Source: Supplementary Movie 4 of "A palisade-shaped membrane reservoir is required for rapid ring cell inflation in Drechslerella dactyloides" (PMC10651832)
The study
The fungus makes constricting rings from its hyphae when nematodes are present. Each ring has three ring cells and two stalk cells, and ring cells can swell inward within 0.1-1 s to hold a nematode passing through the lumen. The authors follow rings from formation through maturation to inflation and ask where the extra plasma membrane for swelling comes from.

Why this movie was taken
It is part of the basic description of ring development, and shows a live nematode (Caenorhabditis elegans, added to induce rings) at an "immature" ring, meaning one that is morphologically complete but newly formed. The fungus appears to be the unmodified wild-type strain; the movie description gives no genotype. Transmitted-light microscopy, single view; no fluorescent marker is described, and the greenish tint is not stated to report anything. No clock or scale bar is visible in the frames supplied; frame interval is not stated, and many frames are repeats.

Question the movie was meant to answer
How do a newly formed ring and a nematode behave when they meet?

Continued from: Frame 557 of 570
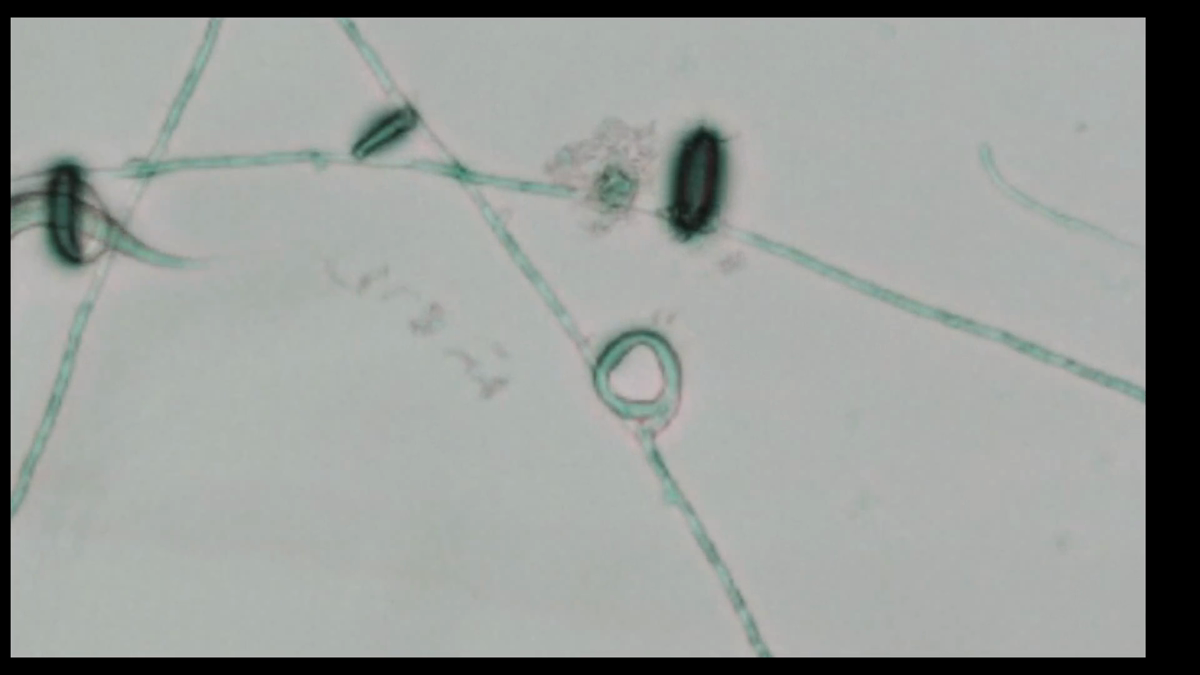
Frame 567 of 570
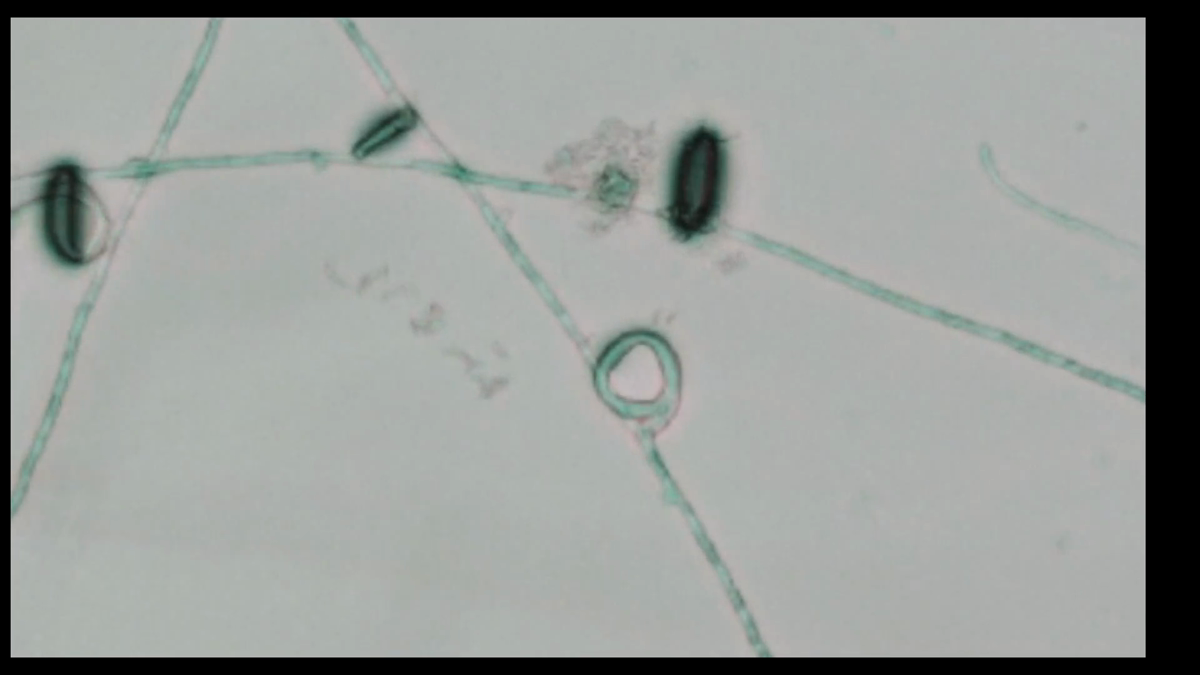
The second ring is letting the nematode go too, with no visible firing. The tail draws steadily into it, getting shorter on the trailing side until none is left there, while a tapering stretch of body still shows beyond the ring. The tail retraces nearly the same curved path, so body-wall muscle waves are still being converted to forward travel with little slip. It shows no stall, buckling or recoil, as would be expected if ring cells had clamped it.

As the tail leaves, the second ring swings back to the breadth and tilt it had before the worm arrived. A ring pushed round by the body and then springing back was probably threaded by it, rather than merely crossed over or under, although its edge-on lumen hides the proof. The pale arc beside it, probably the far rim of the tilted ring, also returns much as before, with no rounded lobes. This ring therefore probably also withstood contact without firing, but its contact was brief and its age is unknown, so it says little about maturity.

The first ring stays open and unchanged, with no delayed inflation. Its prolonged contact remains the better evidence that a fully formed shape does not guarantee a trap ready to fire.

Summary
*D. dactyloides* builds each ring from three arched cells. In a mature ring, touch can trigger rapid water uptake, and the cells bulge inward to clamp a nematode. Here the ring acted as a snug, passive collar. It was open at frame 1, and the worm was through its lumen by frame 73. From frames 73 to 239 the worm's body-wall muscles kept sending bends tailward, but it advanced only about 2 pixels per frame, roughly a sixth of its free crawling speed; the rest became slip and folding of the rear (frame 159). After a brief pause (frame 251) it gained two more body widths by frame 323. The trunk narrowed where it crossed the ring (frame 239), although bending waves still passed that point. The worm then reversed and slid back by four to five body widths (frames 355-403). It resumed forward waves by frame 419, only its slender tail remained behind by frame 485, and it was free by about frame 519. The ring was still open at frame 567, with its lumen area within 3% of the start. The frame interval is unknown, so durations cannot be given, but contact spanned more than ten of the worm's bending cycles.

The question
The movie answers this clearly for one ring: the worm entered, was hindered, struggled and escaped, and the ring did not close. The best evidence is the open ring before and after (frames 1, 557 and 567), along with sliding in both directions (frames 323 and 379) and open lumen beside the thin rear (frames 323-372 and 485). In the study's other movies fired rings stay inflated, so the unchanged final lumen makes partial swelling very unlikely. The movie only partly answers why. The ring's immaturity comes from the movie's description; it fits earlier work in which newly formed rings of this species needed several more hours before they could inflate (PMC9769606). Non-firing alone does not prove it, because in the study's capture movie (Supplementary Movie 1) one ring fired only after the worm had moved within it for hundreds of frames. Sensing, wall yielding and membrane reserve cannot be separated. The second ring was probably threaded too and did not fire, but briefly.

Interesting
1. The ring squeezed the worm for a long time without firing (frames 159-419). Pressure alone may therefore be insufficient before some later step in maturation. I am confident it did not fire, but not of the cause. Pressing rings of known age with a microneedle while imaging calcium, then applying heat, which makes most 72-hour wild-type rings inflate (PMC9769606), could separate sensing from the capacity to swell.

2. An unfired ring still slowed the worm about sixfold and was followed by a reversal (frames 323-379). Friction could give a ring extra time to fire, and collar pressure might prompt reversals. The braking is well supported, but its cause may be partly geometric: the first ring lay flat, whereas a similar-sized ring standing edge-on hardly slowed the worm (frames 485-567). The cause of the reversal is a guess. Rings of different orientation, worms of different widths, and touch-insensitive *mec-4* mutants could test these ideas.

3. The ring withstood pulling and regained its shape (frames 1 and 567), so its wall is probably elastic before it can inflate. I am moderately sure, as tilt hid much of the deformation. Micro-indentation across ring ages, followed by later trigger tests, would show whether stiffness changes and whether the ring remains functional.

